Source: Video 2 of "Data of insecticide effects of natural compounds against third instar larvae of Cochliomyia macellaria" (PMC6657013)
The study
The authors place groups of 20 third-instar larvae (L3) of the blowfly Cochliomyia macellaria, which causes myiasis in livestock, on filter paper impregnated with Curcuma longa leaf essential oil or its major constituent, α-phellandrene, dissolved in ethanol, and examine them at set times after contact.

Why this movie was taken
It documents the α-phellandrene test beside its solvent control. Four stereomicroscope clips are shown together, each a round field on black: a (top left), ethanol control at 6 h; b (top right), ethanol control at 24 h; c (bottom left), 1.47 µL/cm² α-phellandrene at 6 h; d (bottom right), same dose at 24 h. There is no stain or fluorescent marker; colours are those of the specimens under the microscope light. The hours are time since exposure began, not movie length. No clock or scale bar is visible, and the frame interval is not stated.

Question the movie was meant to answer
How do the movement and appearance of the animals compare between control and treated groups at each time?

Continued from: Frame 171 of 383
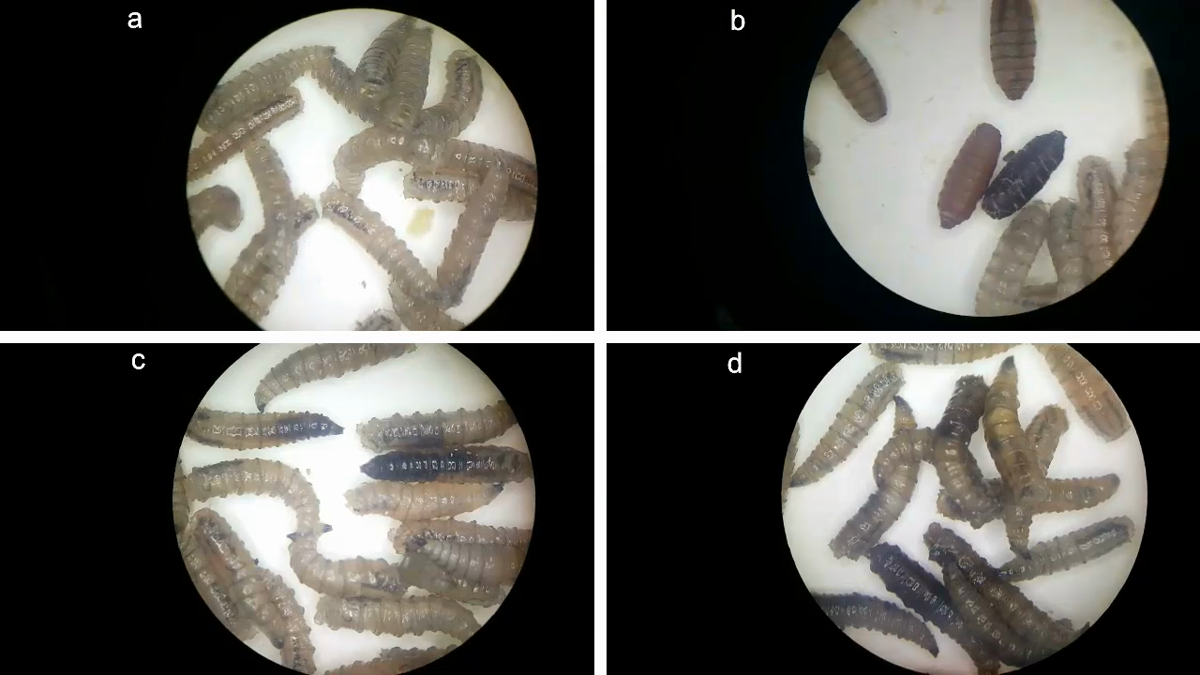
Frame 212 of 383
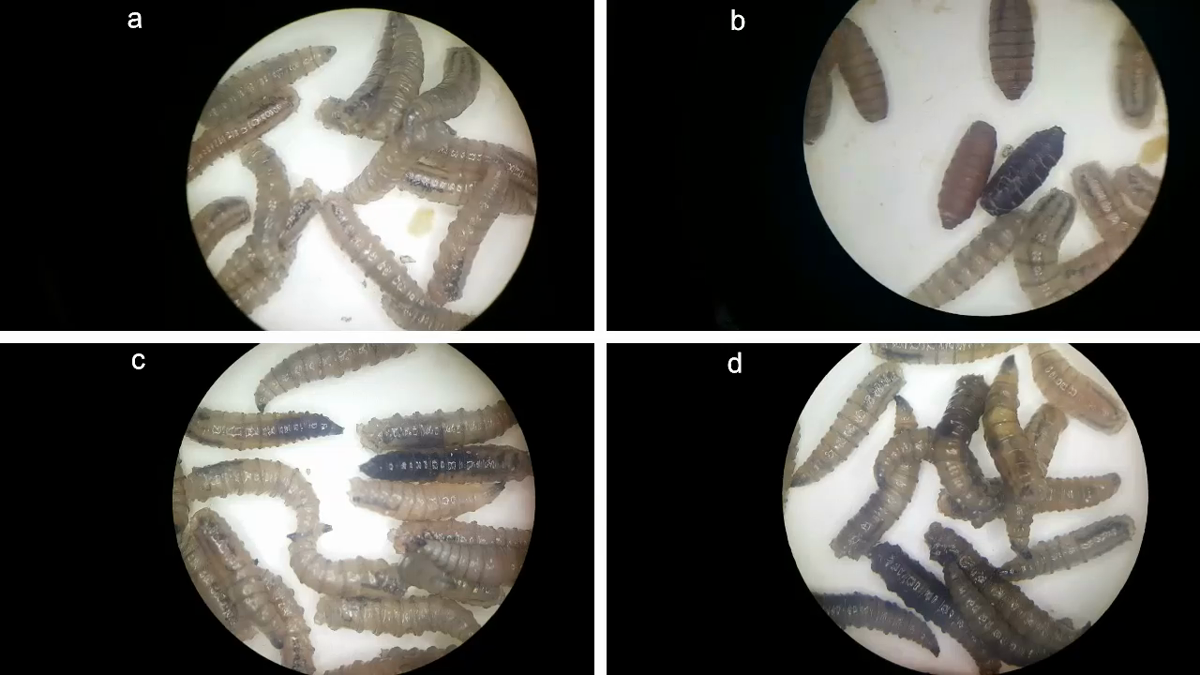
The untanned 24 h controls keep cycling between shortening and extension. The larva touching the very dark barrel draws back into a thick, rounded form, then lengthens and slims as it reaches the barrel again, as expected when muscles reshape a body of nearly constant volume. The two barrels shift only slightly and keep their outlines. A larva moving along the margin uncovers a yellowish deposit, possibly dried gut fluid, excreta or food. At the opposite margin a flexible larva enters beside one of the brown, ringed bodies, which swings toward upright without bending and was probably pushed.

In the 6 h controls, the central larva unfolds its arch and straightens, while another withdraws its draped front and then points it outward.

Treated larvae at 6 h largely hold their postures, but the pale, dark-tipped one lifts its blunt end by a further quarter of a body width. At 24 h the tan edge larva swings its tail and becomes shorter and rounder. Its flank rests against the stubby brown larva, which shifts with it, so only the edge larva clearly supplies force. Immobility is not complete at either time.

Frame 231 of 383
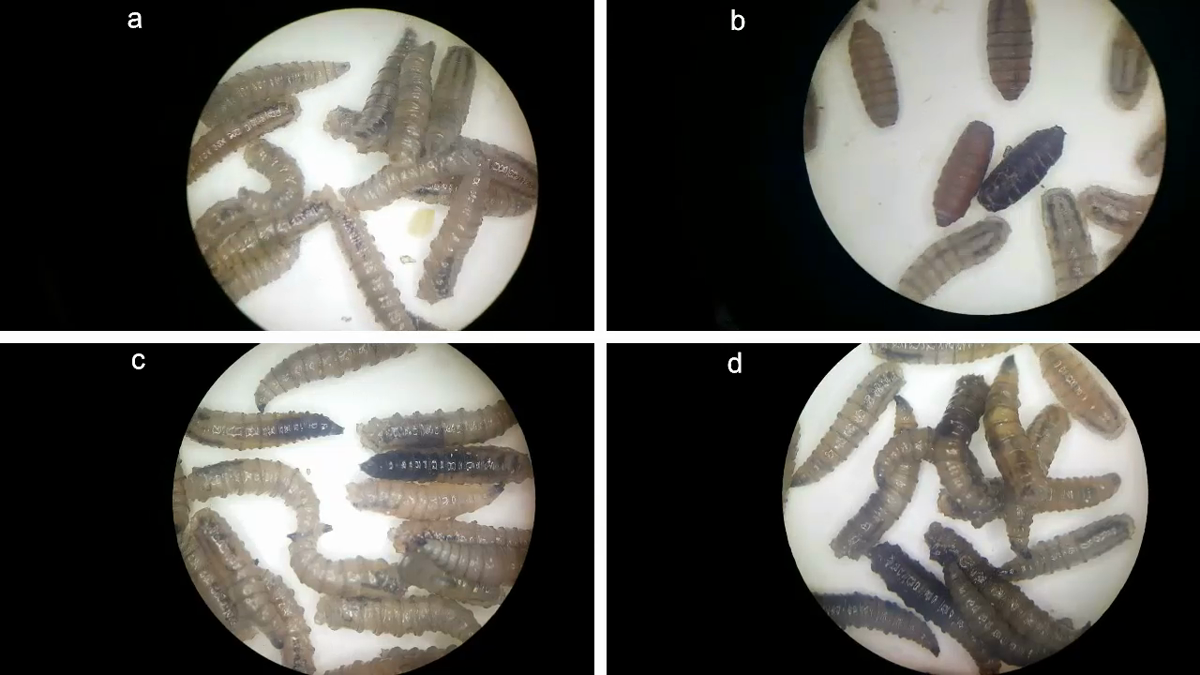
The untanned 24 h controls bend and withdraw under their own muscle power. The larva beneath the barrels keeps its rear portion near the margin while its free end arches, slips clear of a neighbour, then pulls back into a shorter, thicker body, as one-sided bending gives way to more general longitudinal shortening. That neighbour straightens its own curve alongside the very dark barrel. The dark barrel rotates slightly as the larvae shift, whereas the reddish one stays almost still; neither flexes.

A brown, ringed body at the opposite margin slides further into view without changing shape, next to a flexible larva that also shifts. It was probably pushed, as a puparium would be.

In the 6 h controls, one larva curls into a hook, while in the upper cluster a pointed front extends alongside another.

The pale, dark-tipped treated larva at 6 h lets its blunt end sink slightly; the others remain fixed. At 24 h the tan edge larva lengthens and rolls again, its tail moving clear of the margin while it stays in contact with the stubby brown larva. The remaining treated animals hold their postures.

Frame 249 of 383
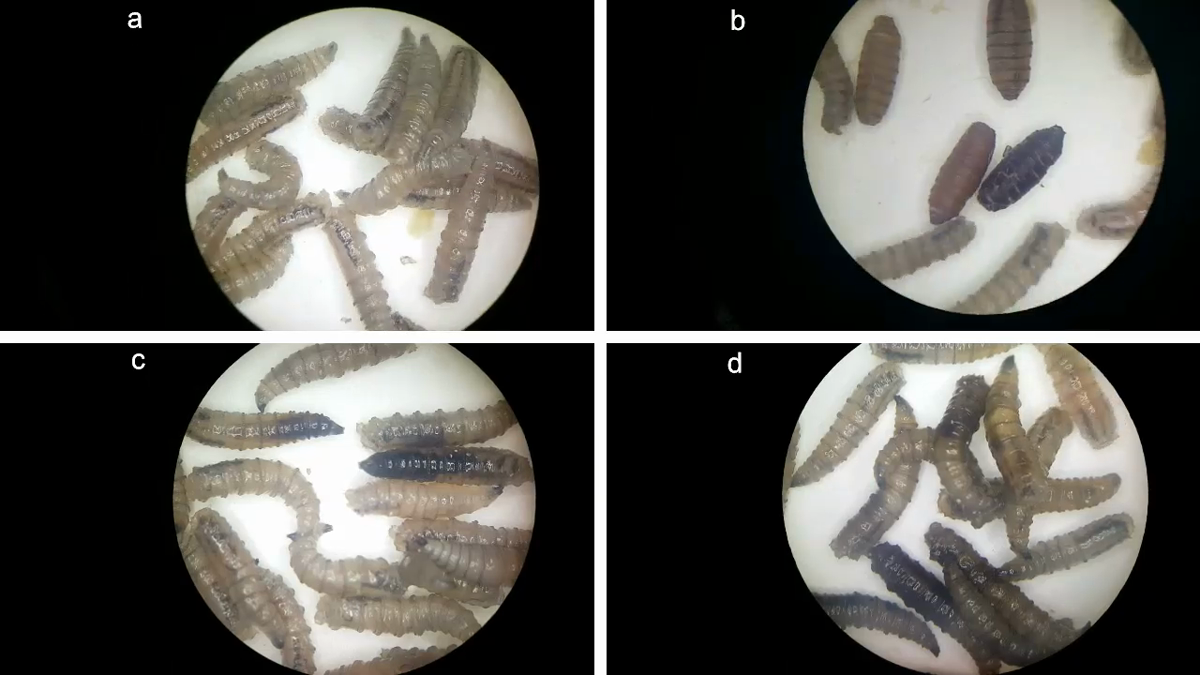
The tan edge larva in the 24 h treated group makes its largest swing so far. Its tail sweeps inward, the body goes from broad and straight to slimmer and slightly bent, and its highlights shift along the flank, so it probably combines bending with some rolling. Nothing visible pushes it, and other treated larvae away from it hold still, although part of its body is out of view. In the related blowfly Lucilia cuprina, larvae at this dose of α-phellandrene were reported to include some that regained motion by 24 h [PMC6251368], so recovery is possible here too.

At 6 h the pale, dark-tipped treated larva slowly lowers its blunt end, while the rest stay fixed.

Among the 24 h controls, a flexible larva enters beside a brown, ringed body, which swings through upright as one piece without changing outline. This favours passive turning of a rigid case, probably a puparium. Below the barrels, two larvae bend aside, and their paired dark lines, probably tracheal trunks seen through the cuticle, shift to one side as they roll. The reddish barrel turns slightly as a larval end reaches it; the dark one does not.

In the 6 h controls, the hooked larva swings its pointed front outward.

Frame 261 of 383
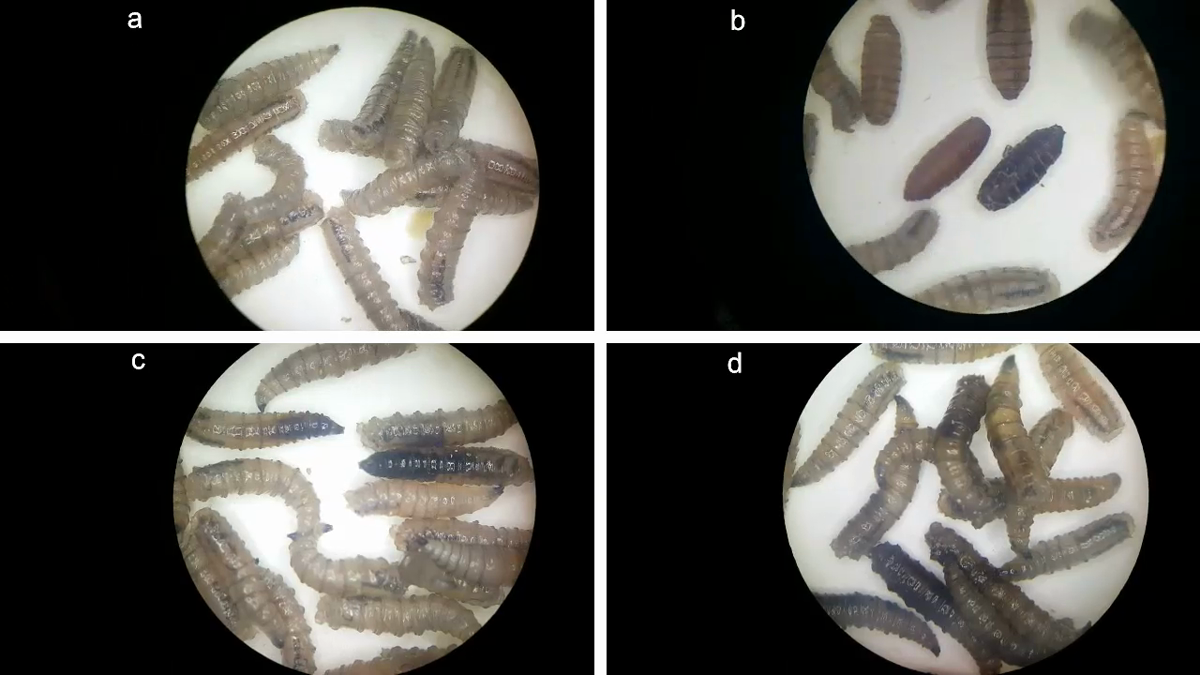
The reddish barrel in the 24 h controls is again turned by a neighbour. The larva beneath it bends aside, returns to the barrel's lower end, then shortens and curls its own end toward it. The barrel swings away from its very dark neighbour without bending, while the dark one stays put, so the turn is probably passive. A second larva sweeps down to the margin and rolls: its paired dark lines, probably tracheal trunks, go from slanted to side by side along the body. A third slides well into view along the opposite margin, evidence of sustained crawling.

In the 6 h controls, the hooked larva draws in its pointed front, and another narrows and bends near the fluid patch.

Treated larvae at 6 h stay nearly fixed. At 24 h the tan edge larva swings back outward and straightens, reversing its inward bend. Its flank still rests against the stubby brown larva, but that animal is passive or nearly so and does not drive the swing. Reversibility favours muscle activity over passive settling, although contact outside the field remains possible.

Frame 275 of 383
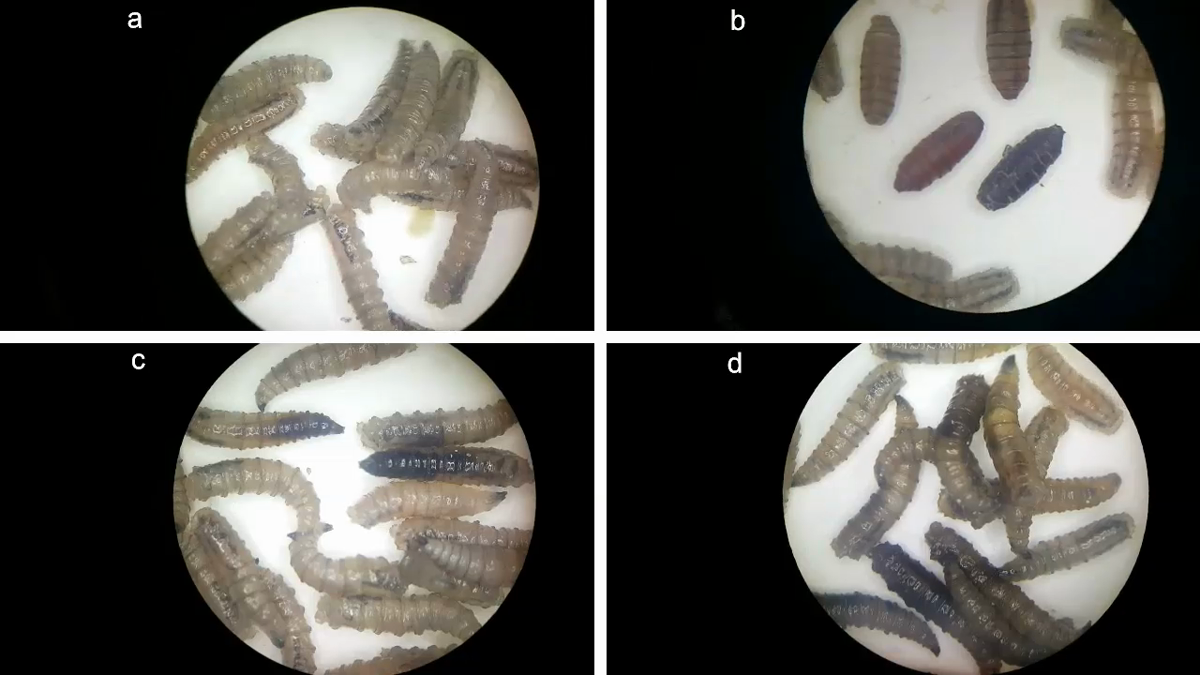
The 24 h controls release the barrels, a useful test of which animals move themselves. The larva beneath the reddish barrel withdraws its end, the barrel shifts slightly at first and then stays put for the rest of the interval. The larva meanwhile keeps bending down toward its neighbour and rolls, its paired dark lines coming into view and then disappearing. The very dark barrel and the two brown, ringed animals beyond also keep their places, even as a flexible larva beside one of them retreats out of view. This favours several animals already inside hardened puparia, although stillness alone cannot prove it. At the far margin, a curved larva straightens and draws back while another extends inward.

In the 6 h controls, a larva retracts its pointed front into a rounded end, and the central pair straighten and thicken, again showing reversible contraction.

The pale, dark-tipped treated larva at 6 h now moves clearly: its blunt end drops by about a third of its body width and its dark tip comes away from the dark neighbour, arching the back. At 24 h the tan edge larva bends strongly, and the stubby brown larva it touches leans with it, then partly rights itself. The other treated animals hold still.

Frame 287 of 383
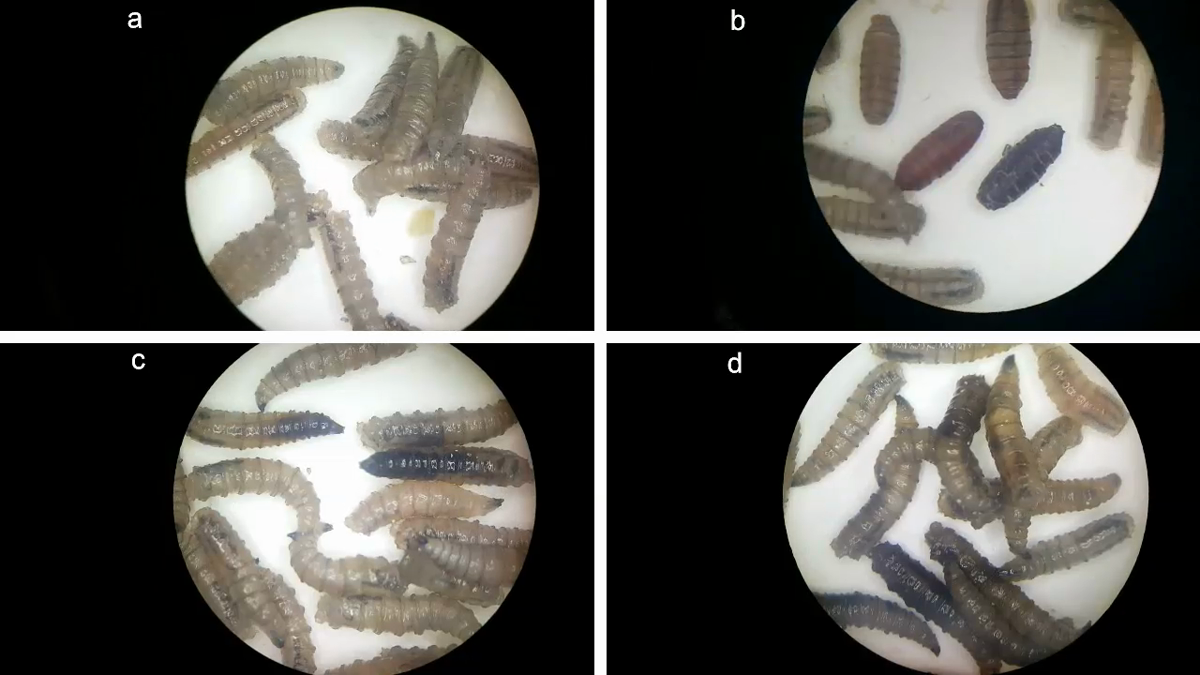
The 24 h control larvae keep searching with their extensible fronts. One larva below the barrels swings its free end up and away from its neighbour. A second then pushes in from the margin across it, stretching until its end touches the reddish barrel, probably by driving haemolymph forward as its front narrows. The barrel holds its place despite this contact, so not every touch is forceful enough to turn it. At the opposite margin, a larva holds its position for most of the interval, then draws its end back. The dark barrel and the brown, ringed animals stay still.

In the 6 h controls, a curved front straightens and others in the upper cluster extend points.

Among treated larvae at 6 h, the pale, dark-tipped animal deepens its arch: both ends sink while the middle stays high, with no visible push. Bending both ends about a raised middle requires muscle, so contraction persists even in an animal with a darkened end. At 24 h the tan edge larva again shifts and broadens, its highlights moving across the body, consistent with rolling, and the stubby larva under its flank leans with it; the others hold their postures.

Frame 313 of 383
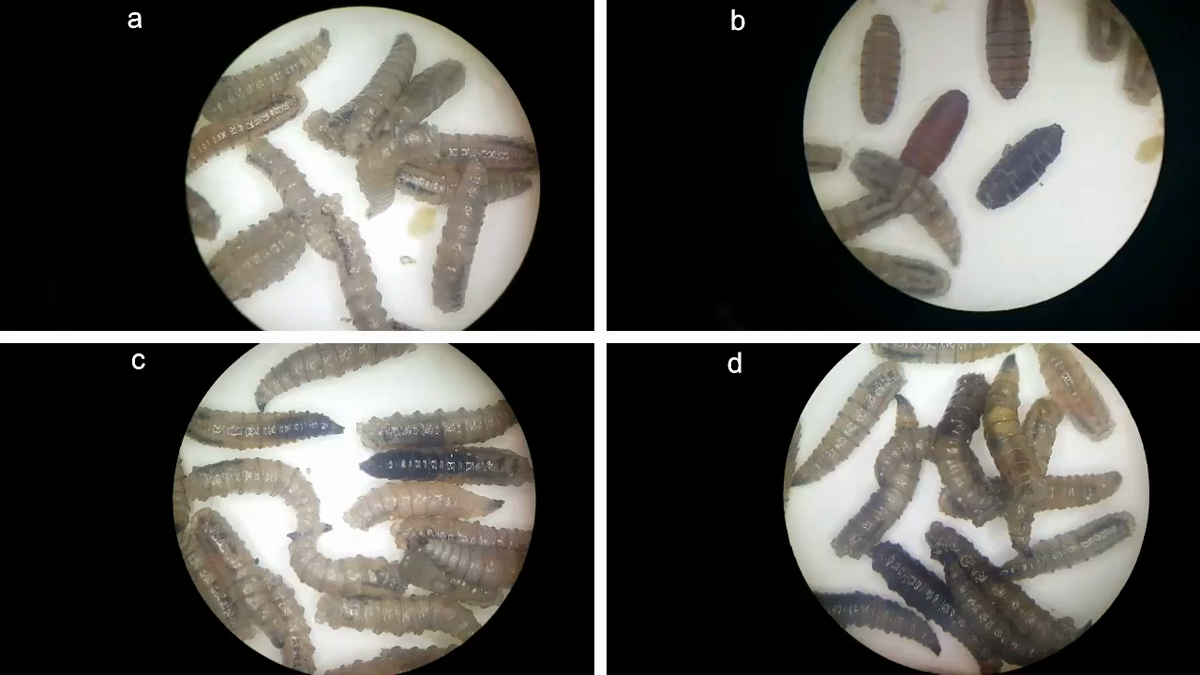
An untanned 24 h control larva next to the reddish barrel now crawls forward with its full sequence in view. It bends aside and drives a pointed front past the barrel. It then hauls its rear into view, the front becoming blunt as the body shortens, and finally stretches the point out again. The likely cause is alternating longitudinal contraction and haemolymph-driven extension, with the blunt trailing end showing dark lines that are probably tracheal trunks. As this body crosses it, the barrel swivels by roughly 20° without flexing, again fitting passive turning of a puparium. The very dark barrel and brown, ringed animals stay still.

In the 6 h controls, one central larva swings its front downward while another lifts a pointed front.

Among treated larvae at 6 h, the pale, dark-tipped one begins to raise its blunt end again, so its arch starts to relax. At 24 h the tan edge larva swings its tail inward across the stubby brown larva, whose free end becomes more upright while they touch. Contact explains that second movement, so only one treated animal at 24 h clearly contracts, and none of the treated larvae crawls.

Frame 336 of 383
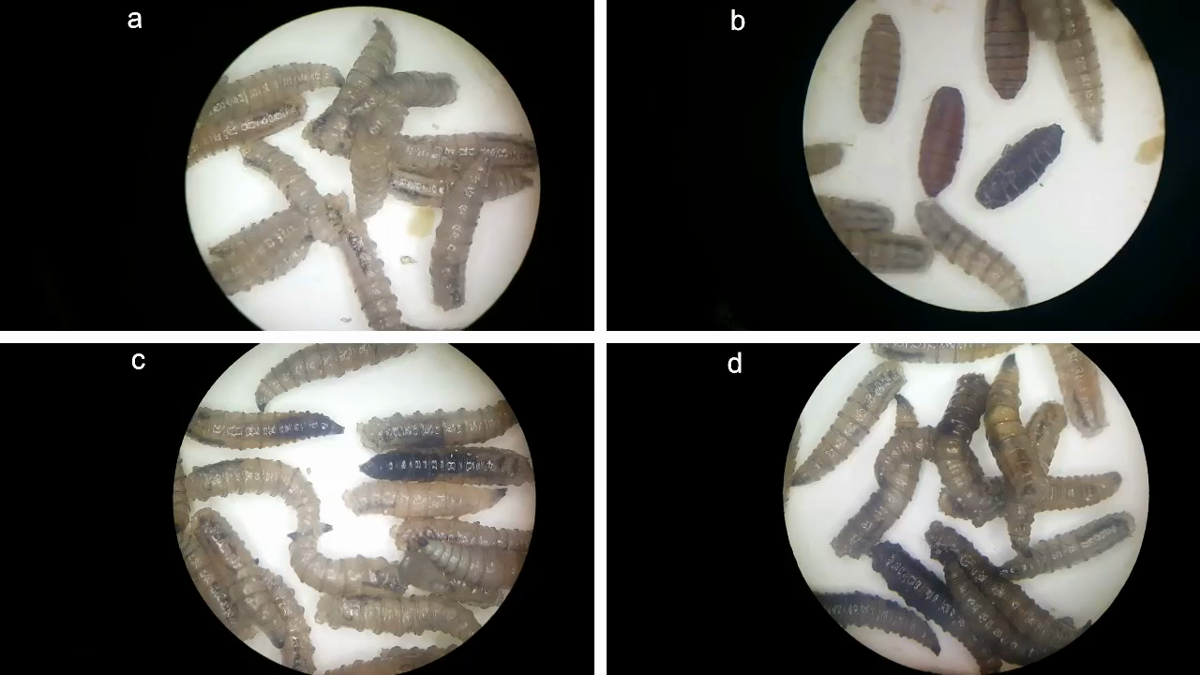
The untanned 24 h controls repeat the crawling cycle with both ends in view. The larva crossing the reddish barrel stretches its pointed front toward the margin, draws up its blunt rear as the front thickens, then stretches again. Its rear clears the barrel, confirming head-first travel. Another larva advances from the far margin in the same alternation of thick, blunt contraction and slender extension, as expected when longitudinal shortening alternates with haemolymph-driven lengthening. The reddish barrel swings to near upright while touched, without flexing, then hardly moves; the very dark barrel and brown, ringed animals stay put.

In the 6 h controls, a front near the margin lowers and larvae in the upper cluster swing apart.

Among treated larvae at 6 h, the pale, dark-tipped animal straightens: its blunt end rises by over a third of a body width and its dark tip, still visible, returns toward the dark neighbour. This reverses its earlier arching with no visible push, strong evidence for surviving muscle activity. At 24 h the tan edge larva swings its tail steeply inward, with the paired lines in full view, and slides off the stubby brown larva. That is a large movement, yet it has not become crawling.

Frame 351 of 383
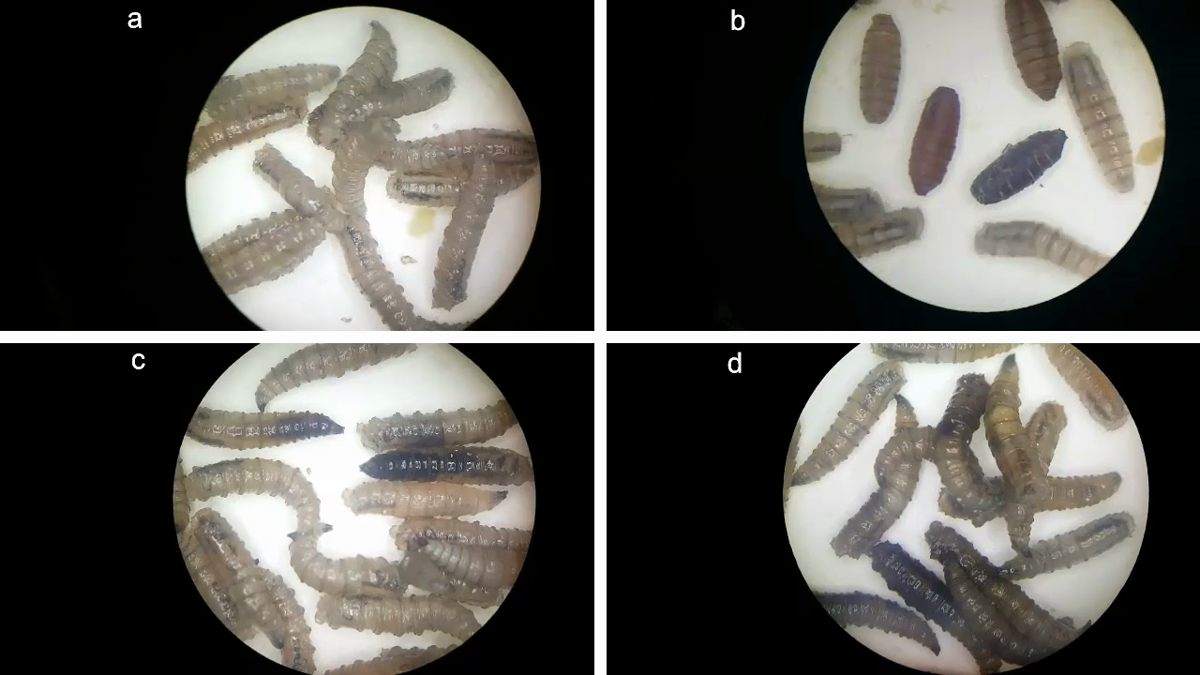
The 24 h control larvae complete their forward crawling and give another natural push test. The larva from the far margin shortens into a blunt plug, stretches to a point, then hauls its whole body into view, its rounded rear showing the paired dark lines of probable tracheal trunks. As this flank passes, the brown, ringed animal beside it tilts without bending, supporting a rigid puparium. The other crawler draws its rear off the reddish barrel, brushes the very dark one, which rotates slightly, then bends and moves toward the margin.

In the 6 h controls, a pointed front pulls back and blunts, and the central larva shortens and curves.

The treated tan edge larva at 24 h swings outward quickly, then stays near that angle as its highlights shift, probably rolling. It has left the stubby brown larva, which now stands upright and stops moving, so that animal's earlier leaning was passive. The edge larva's swing, made with no neighbour touching it in view, is its own best evidence of working muscle. At 6 h the pale, dark-tipped larva holds its straightened posture, and the other treated larvae stay still.

